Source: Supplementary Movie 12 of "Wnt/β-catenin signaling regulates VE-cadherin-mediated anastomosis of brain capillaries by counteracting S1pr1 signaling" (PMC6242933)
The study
The authors film blood vessel development in the hindbrain of living zebrafish embryos and test what Wnt signalling, S1P receptors and endothelial junction proteins do in it. The vessels of interest are the central arteries (CtAs), capillaries arising from two bilateral primordial hindbrain channels; the basilar artery is another hindbrain vessel to which CtAs can connect.

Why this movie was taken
It is the mutant partner of Movie 11 (heterozygous ve-cadherin ubs8/+ embryo). The file number and text indicate a homozygous ve-cadherin ubs8 embryo, lacking the endothelial adhesion protein VE-cadherin; its own description was not available. Single panel, greyscale: probably Lifeact-GFP from Tg(fli1a:lifeact-GFP), as in Movie 11, labelling actin in endothelial cells. Confocal time-lapse, probably dorsal view with anterior left, starting at about 32 h post fertilization if matched to Movie 11. 41 frames; interval not stated in the available text. The printed clock (lower right) and scale-bar label (lower left, possibly 20 µm) are too small to read reliably.

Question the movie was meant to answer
How do hindbrain capillaries behave over time in an embryo without VE-cadherin, compared with its heterozygous sibling?

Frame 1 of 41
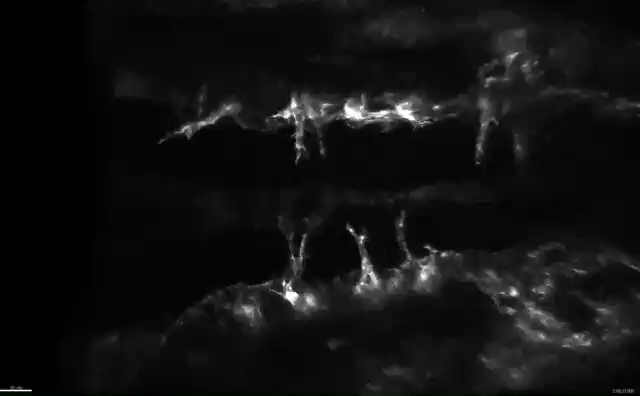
Endothelial cells of the zebrafish hindbrain are building the central arteries, capillaries that sprout from the two primordial hindbrain channels into the neural tissue between them. In normal embryos, tip cells lead each sprout inward with actin-rich filopodia, probably following VEGF from the brain, while stalk cells keep it joined to the parent vessel. Sprouts then connect to the basilar artery or to one another and form a lumen. VE-cadherin holds endothelial cells together and couples their junctions to actin, so this presumed ubs8 homozygote tests which of these steps need it: sprouting, elongation, fusion, or keeping a sprout once formed.

Sprouting is already under way on both sides, so starting a sprout does not appear to require VE-cadherin. Several slender sprouts reach from each channel toward the midline, and one pair shares a base, either a branching sprout or two close neighbours. The probable Lifeact signal shows actin along the sprouts, with fine protrusions at some tips, and is strongest in the channel walls and sprout bases, where cells overlap or junctional and cortical actin may be dense. No sprout clearly joins the faint midline band, probably the basilar artery lying out of focus. Whether these sprouts advance, connect or retract is still open.

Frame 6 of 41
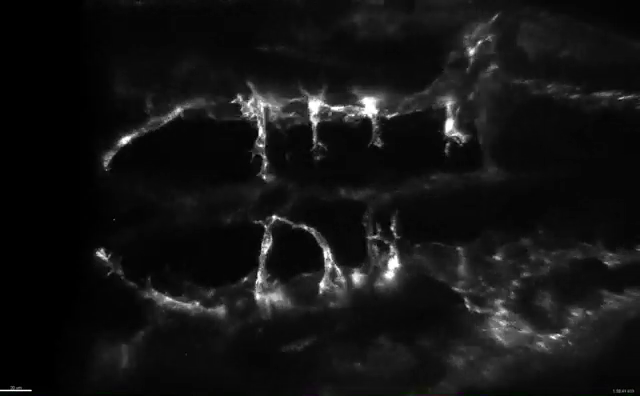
Tip cells are now finding one another, so first contact between sprouts does not appear to need VE-cadherin. On one side, a sprout bends at its tip, sends a fine actin-rich protrusion toward its anterior neighbour, and by this frame the two form a continuous arch. Just posterior, thin cross-bridges link another pair into an H. Continuous actin signal shows touching or close overlap, not a sealed junction or lumen. In trunk vessels lacking VE-cadherin, tip cells also make contact but the joints are poorly stabilised, so whether these links last is the real test.

Initiation continues: two actin-dense spots in the opposite channel wall each send out a new filopodia-tipped sprout, while the most posterior sprout there shortens slightly and puts out a side branch. The most anterior vessels on both sides also lengthen. The shared-base pair was probably one forked sprout, since it has resolved into a single stalk. Basilar connection remains unclear.

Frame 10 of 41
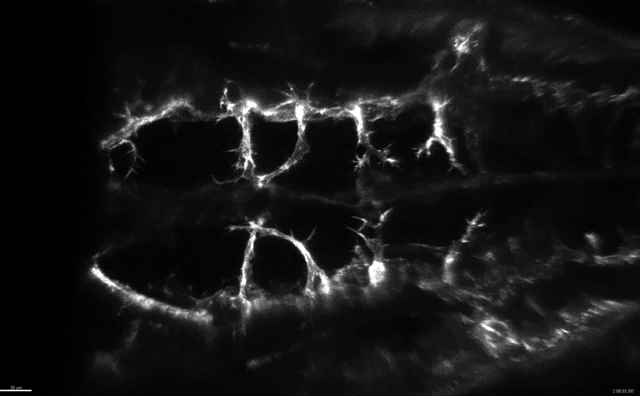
Sprouts in this presumed mutant are still finding partners, but their contacts differ in fate. Opposite the first arch, the second sprout turns anteriorly, extends behind its filopodia and meets its neighbour's tip, closing a mirror-image arch. The older arch persists and its actin signal strengthens along the limb, so some contacts last this long without VE-cadherin, perhaps through other adhesion molecules such as Esama. A lumen is still not evident.

The H-shaped pair fails: its anterior member shrinks to a stub at the channel while the posterior sprout keeps branched processes. The anterior cell may have withdrawn, or its distal part may have detached and joined the neighbour, as weak junctions would allow. The survivor's base becomes compact and actin-dense, possibly a cell body rounding or pulling back.

Tip cells remain exploratory: two unpaired sprouts fork, the anterior vessel on one side sends fine branches inward, and a posterior sprout lengthens. None clearly joins the basilar artery.

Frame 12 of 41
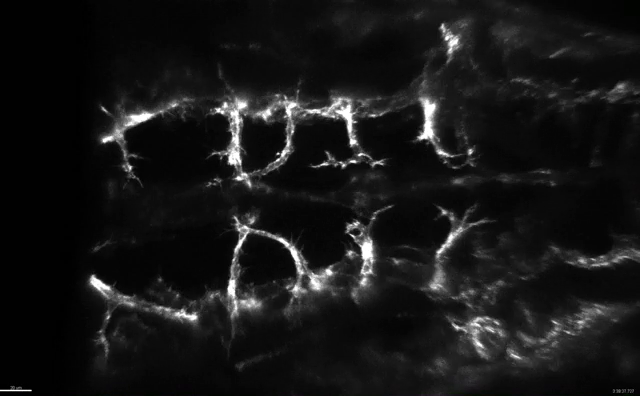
Both arches hold through this interval, about 40 minutes by the clock, while the unpaired sprouts prune and reselect branches. So contact between these sprouts can last without VE-cadherin for now, though no lumen is evident.

Tip cells are choosing directions. Opposite the H-shaped pair's survivor, a forked sprout spreads its branches along the midline, the anterior one growing toward the nearby arch. The most posterior sprout on that side withdraws its anterior branch to a stub, while its posterior branch lengthens and curves. Such selection probably reflects competing filopodia stabilised by local guidance or adhesion.

In the survivor, the actin-dense mass first stretches along the stalk, then sits nearer the tip above a thinner base. This favours a cell body advancing inward over my earlier suggestion of pulling back. Its anterior processes fold into a small loop.

Anteriorly, one vessel consolidates its fine branches into an inward sprout, and the opposite vessel grows a new branch away from the midline. None clearly reaches the basilar artery.

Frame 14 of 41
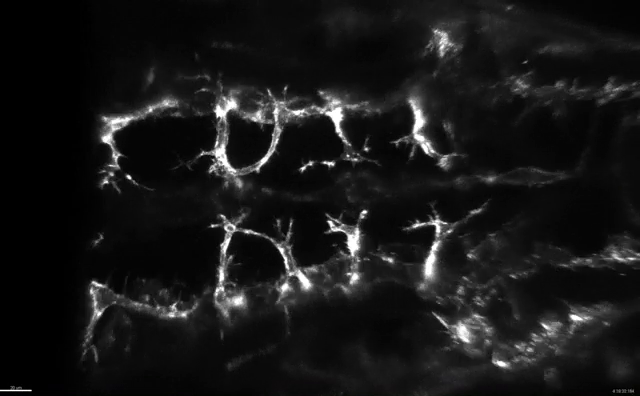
The arches are now maturing at their contacts, while unpaired tip cells keep remodelling. At the apex of the first arch, a small actin ring appears where the two sprouts meet. Anastomosing vessels elsewhere form junctional rings at such sites, so this may be one built without VE-cadherin, using other adhesion molecules, though a tiny membrane pocket would look similar. The opposite arch smooths into a continuous curve, and its anterior limb widens by about a fifth, with actin along both edges of a dimmer core. That could be cells spread over each other or an early lumen-like space; an open lumen is not established.

Being joined does not silence sprouting: the first arch's posterior limb sends two new protrusions toward the midline.

Among unpaired sprouts, the H-pair survivor's loop opens into a broad spiky process and its long posterior filopodium shortens to a knob. The opposite forked sprout's anterior branch looks nearly severed from its thinning stalk, suggesting weak attachment unless the link left the focal plane. The most posterior sprout on that side regrows an anterior branch, so its earlier pruning was not final.

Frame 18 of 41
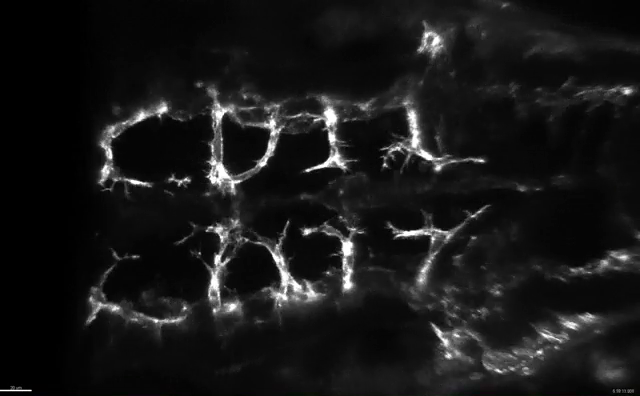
Contact and stable connection are separating more clearly in this presumed mutant. Over about 80 minutes by the clock, the forked sprout beside the smooth arch extends its anterior branch until it meets or nearly meets the arch, then pulls back within about 20 minutes to a short, thick arm. That branch is clearly continuous with its stalk, so the near-severing I suggested earlier was only a thin or out-of-focus stretch. Weak adhesion could explain the failed contact, although normal tip cells also test and drop partners.

The first arch persists, but its small ring gives way to several fine strands around the apex and anterior limb. The joint is being reworked rather than visibly resolving into one tube; cells may be pulling apart, or new protrusions bridging.

Anteriorly, one vessel sends a long branch toward the smooth arch, and its tip ends up apparently isolated, through breakage or an unseen thin tether. The opposite vessel grows an inward sprout, while its outward branch appears to shorten, although drift is also carrying that branch toward the edge of the field. The H-pair survivor extends an arm toward the first arch without joining it.

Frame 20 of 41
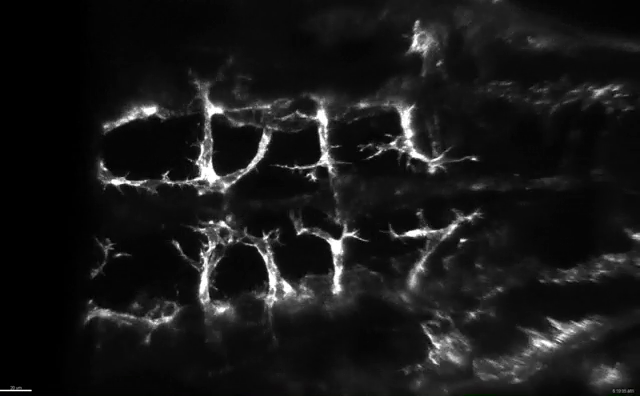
Anterior endothelial cells have now formed a longer link: the branch from the most anterior vessel joins the smooth arch near the midline, becoming continuous within about 20 minutes and lasting the next 20. The tip that seemed isolated earlier was therefore either bridged quickly or held by an unseen tether, so breakage is less likely. Making and briefly holding a new contact still does not appear to need VE-cadherin. The anterior limbs' apparent gaps lie where drift has carried them to the field's edge and should not be read as detachment.

Two faint strands now cross the midline. One is new and runs between the forked sprout and the H-pair survivor; the other lies beneath the two arch apices and has been visible for about two hours. They may be tips reaching deeper toward the basilar artery, or parts of an existing basilar loop below the arches; overlap is possible and no lumen is shown. The forked sprout's anterior arm thins and extends again, so it is still probing. The first arch loses most of its long midline-directed protrusion yet stays continuous, with its apex still a mesh. Actin falls where the smooth arch's posterior limb meets the channel, perhaps a weakening base.

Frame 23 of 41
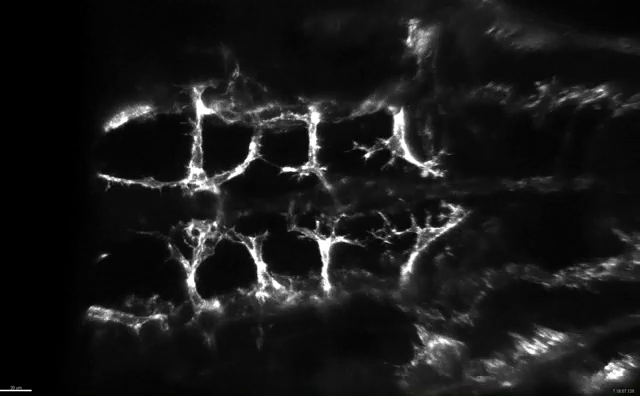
Endothelial cells still make contacts, but over this hour the joins thin or reopen faster than they consolidate. The forked sprout's anterior arm first draws back and bunches; the smooth arch's posterior limb then puts out a process of its own and the two meet. About 20 minutes later only a taut thread links them, the arm's tip now compact and actin-dense. It could be a retraction fibre under tension or a tether before fusion; without VE-cadherin, weak anchoring is a plausible cause.

The first arch's apex opens into several actin-edged holes and its limbs become Y-shaped, joined by only fine strands. This supports cells pulling apart or bridging with new protrusions more than one orderly junctional ring.

The cross-midline strand fades and loses continuity, leaving the forked sprout a short process pointing toward the presumed basilar artery, so a stable connection there is less likely. The anterior link persists but slims. The smooth arch's base stays dim without clearly detaching, while the H-pair survivor grows a crown of filopodia: exploration is undiminished.

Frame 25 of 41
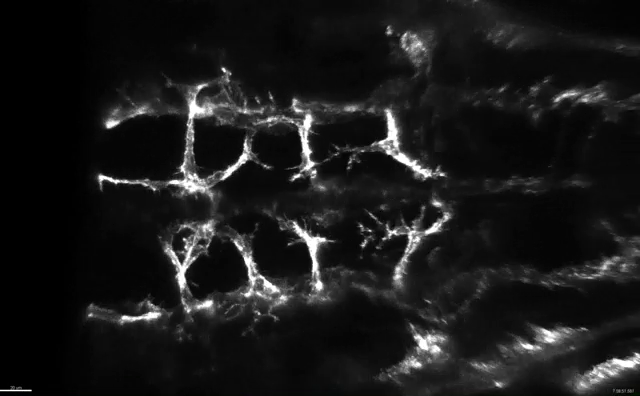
Endothelial cells are exchanging partners rather than securing the ones they had. The thread between the smooth arch and the forked sprout disappears within about 20 minutes as the sprout's compact anterior arm collapses back to its stalk. It was therefore more likely a retraction fibre than a tether leading to fusion. The arch keeps its short process, and the forked sprout soon puts out new anterior protrusions, so failed adhesion does not stop exploration. In the smooth arch's anterior limb, the dimmer core present for about three hours fills in, so any luminal space there has failed to expand.

Meanwhile the most posterior sprout on that side lengthens its anterior branch until, by this frame, a thin strand meets or nearly meets the forked sprout's tip. Tip cells thus still find neighbours in this presumed mutant; whether this contact holds is untested. The forked sprout's midline process also shortens, further weakening the case for a basilar connection there.

The first arch remains an open, Y-shaped mesh, and the anterior link persists. Fine protrusions appear on the outer side of the channel by the first arch's posterior base, pointing away from the midline, so exploratory activity is not confined to sprout tips.

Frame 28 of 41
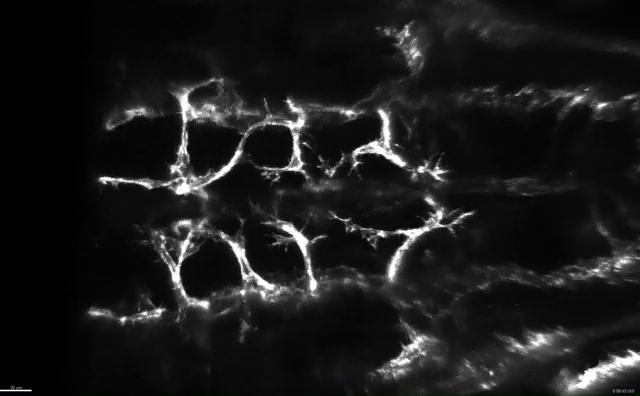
Endothelial cells now restore a partnership they had lost: within about 20 minutes the smooth arch's process and the forked sprout's new anterior protrusion meet, and the thin bridge holds for the next 40. Near the channel, the arch's posterior limb also consolidates into a smooth curve running into the forked sprout's base, so the two vessels enclose a ring. That limb, whose base looked weak earlier, has perhaps shifted its attachment along the channel. Repeated attempts can thus yield links lasting at least this long without VE-cadherin, though neither shows a lumen.

The newest contact fails: the most posterior sprout's anterior branch withdraws from the forked sprout within about 20 minutes, re-extends without rejoining, and ends in a nearly isolated tip, either broken off or held by an unseen tether. Across the midline, its counterpart lengthens an anterior branch toward the H-pair survivor, whose filopodia fan anteriorly, but a gap remains. The first arch stays a mesh. Both posterior sprouts grow spiky tips, so partner-searching continues.

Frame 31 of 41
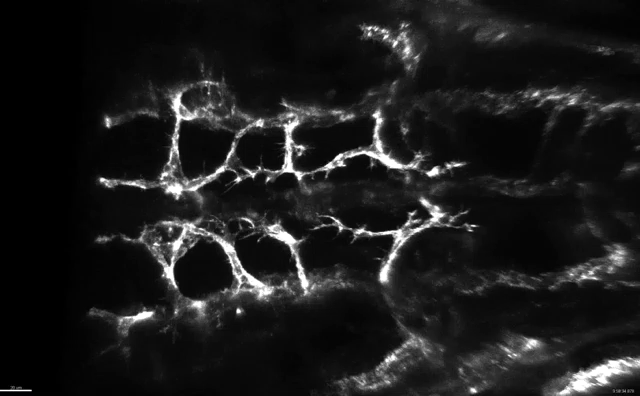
Endothelial cells are now joining end to end near the midline, so failed contacts in this presumed mutant can be retried successfully. The most posterior sprout on the smooth arch's side first gathers its ragged anterior branch, whose nearly isolated tip was therefore probably still tethered, then reaches the forked sprout within about 40 minutes by the clock and stays joined for the next 20. The arch-to-forked-sprout bridge also gains actin, completing an apparent chain from the anterior link to the posterior sprout.

The ring I described does not last near the channel: the arch's posterior limb thins, and its smooth curve into the forked sprout's base opens, leaving a blunt end at the channel wall. Weak junctions could explain this, or cells may be moving into the midline link.

Across the midline, the H-pair survivor's anterior filopodia touch the first arch's posterior limb, partly withdraw, then return as a looped mesh, not a clear joint. The first arch also extends a process anteriorly. No lumen or basilar connection is evident.

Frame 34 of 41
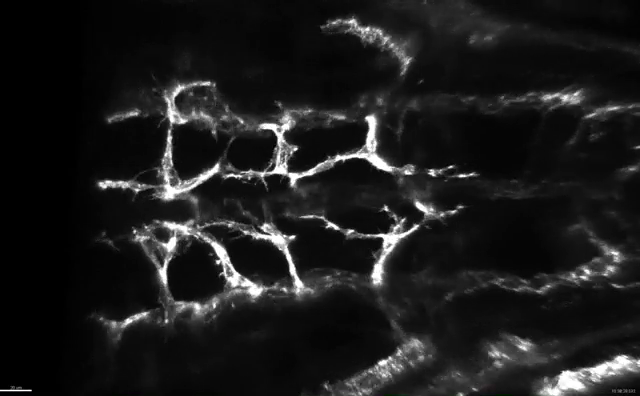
Endothelial cells of the smooth arch's posterior limb are pulling apart, while the chain near the midline holds. Over about an hour the limb thins in its middle to a faint thread. Its channel-side end draws toward and joins the forked sprout's base as a compact, actin-rich arm, and its other end stays in the chain. The blunt end I described was therefore not a lasting separation. Cells migrating to opposite neighbours would look like this, as in normal vessel pruning, but weak cohesion without VE-cadherin could equally let the limb split.

Across the midline, the H-pair survivor's mesh lengthens into a slender arc that, by this frame, reaches the first arch's apex: another retried contact, not yet tested. The posterior sprout there frays, then re-extends a thin anterior branch, still short of the survivor.

The forked sprout's stalk now shows parallel actin strands, perhaps overlapping cells; a lumen cannot be inferred. Faint processes near the survivor point toward the presumed basilar artery without a clear connection.

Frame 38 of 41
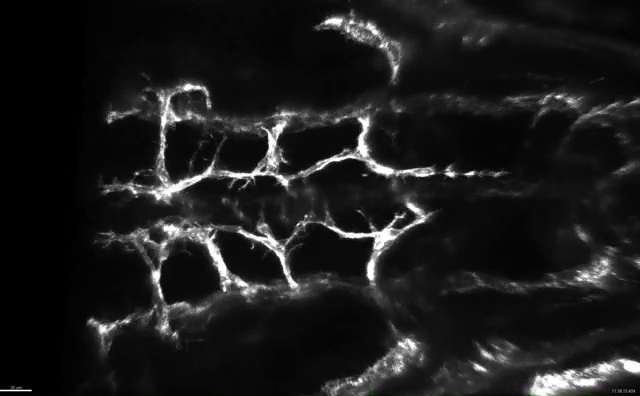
Endothelial cells on the second side now complete a chain of joined sprouts near the midline, matching the other side's, so late contacts still form without VE-cadherin. For about 40 minutes the H-pair survivor and posterior sprout stay apart. The survivor then sends a ragged, filopodia-rich process posteriorly, the posterior sprout's anterior branch spreads toward it, and within 20 to 40 minutes they meet in a thin, continuous link. Both partners apparently search actively; whether this newest link lasts is untested. The survivor's contact with the first arch persists but thins near the apex.

Across the midline, the smooth arch's posterior limb stays split. Its thread changes little, remaining as a faint, tapering spur on the chain whose tip ends at or just short of the channel wall, so contact there is unresolved. The channel-side part is now absorbed into the forked sprout's base. Isolated strands nearby may be remnants or out-of-plane protrusions. The chain itself holds, so this looks like selective regression, though poor cohesion could contribute. The posterior sprout there lengthens its posterior branch along the midline, while its counterpart's shortens. No lumen or clear basilar connection is evident.

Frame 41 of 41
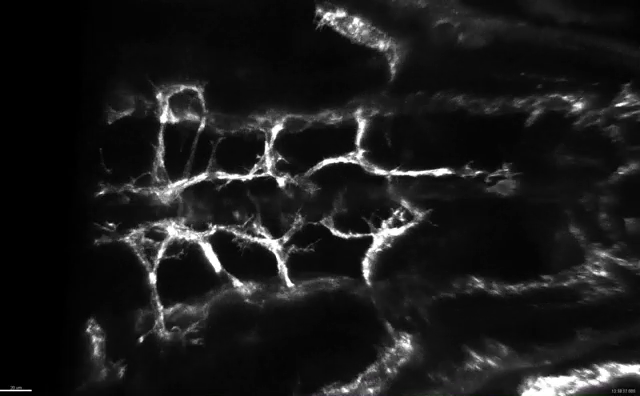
Endothelial cells end the movie still exchanging contacts, with both chains weakest at their late posterior joins. Over about an hour by the clock, the forked sprout's link to the posterior sprout on the smooth arch's side fades within the first 20 minutes and ends as a frayed, faint process, so that chain no longer holds securely. Across the midline, the H-pair survivor's newest link opens within 20 minutes, then returns only as a thin thread. This fits poor junction stabilisation without VE-cadherin, though normal pruning remains possible.

New links still form. The smooth arch's anterior limb carries a hooked branch on the outer side of its channel; the hook now turns inward and, with one of the isolated strands, forms a slender limb down to the chain. That strand was therefore probably an active protrusion, not a remnant. The first arch's posterior limb becomes a blunt, actin-rich column tied to the channel by a thin strand, perhaps as cells move inward.

Sprouting, elongation and contact thus persist in this presumed mutant, while lasting joins are inconsistent and the vessels stay thin. In the matching heterozygous embryo, most joined sprouts are already wide, smooth tubes by about 10 hours. Here no lumen or clear basilar connection is shown after 13.

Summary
Endothelial cells sprout from the paired primordial hindbrain channels, and actin-rich tip cells probe the tissue near the midline for partners. Times follow the printed clock, as best read: about 20 minutes per frame, 13.2 hours in all. Sprouts were present at the start. The first arch between neighbouring sprouts had formed by about 1.5 h and its mirror-image partner by 2.8 h, while the H-shaped pair lost its link. From about 4 to 8 h, unpaired tips forked, touched and withdrew. The smooth arch's anterior limb showed a dimmer core between actin-lined edges from about 4 h, but this filled in by 7.5 h and the limb later narrowed to about half its width. An anterior link formed by 6 h, and the first arch's apex opened into a mesh by 7.2 h. One side completed a chain of joined sprouts by 9.5 to 9.8 h and the other by 12.2 h. Meanwhile the smooth arch's posterior limb split, by about 10.8 h. At the end both late posterior joins had frayed or thinned, although a new anterior limb had formed. Contacts were thus repeatedly made, lost and retried; no lumen was demonstrated.

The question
In this presumed VE-cadherin mutant, hindbrain capillaries sprout, elongate and find neighbours (frames 1–10), and some links last for hours, such as the joined apex of the smooth arch (frames 10–41). Other contacts fail or need several attempts: the H-shaped pair (frame 10), the forked sprout's bridge (frames 23–28) and the posterior joins (frames 25–41). The clearest difference from the heterozygous embryo (Movie 11, same interval) is the tube. There, one sprout more than doubles in width within 20 minutes at about 2.5 h, its joined neighbour inflates about two hours after contact, and most joined sprouts are smooth, hollow tubes by 10 h. Here, the first arch becomes a mesh (frames 18–34) and the smooth arch's anterior limb, after its brief hollow look, thins instead. VE-cadherin therefore seems dispensable for sprouting and first contact, and needed for stable joins and lumen expansion. This agrees with the discontinuous lumens reported in ubs8 mutants (PMC6119192) and the thin, lumenless central arteries of knockdown embryos (PMC2685470). Only one embryo of each kind is compared, and actin signal does not establish junctions, flow or basilar connection; absent flow could itself contribute to the thin vessels.

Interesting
First, sprouts join same-side neighbours into chains flanking the midline, and one posterior branch extends along it (frames 31–41). The heterozygous embryo also builds a same-side chain with a posterior branch along the midline, so the chains alone are not a mutant feature. Whether basilar fusion fails is open: a faint strand persists beneath the two arch apices (frames 14–41) and could be a basilar loop or a connection. Knockdown embryos show central arteries that join one another instead of the basilar artery (PMC2685470). Deep z-stacks with a basilar marker, compared with siblings, would test it.

Second, the smooth arch's posterior limb splits mid-length, its channel-side part joining the forked sprout while a faint spur stays on the chain (frames 31–41). This could be pruning by cell migration or splitting from weak cohesion. The split is fairly clear, the mechanism not. Nuclear tracking with ZO-1 imaging and a flow tracer would distinguish them.

Third, joined vessels keep sending out protrusions, and the first arch's apex becomes a multi-holed mesh (frames 14–34). Heterozygous vessels look smooth once inflated, keeping filopodia mainly at free tips, and trunk vessels of knockdown embryos likewise stay active after contact (PMC2685470). Persistence is clear, causation moderate, since lack of a lumen rather than lack of VE-cadherin might keep tips active. Filopodia counts before and after contact in siblings, plus mosaic VE-cadherin rescue, would test it.

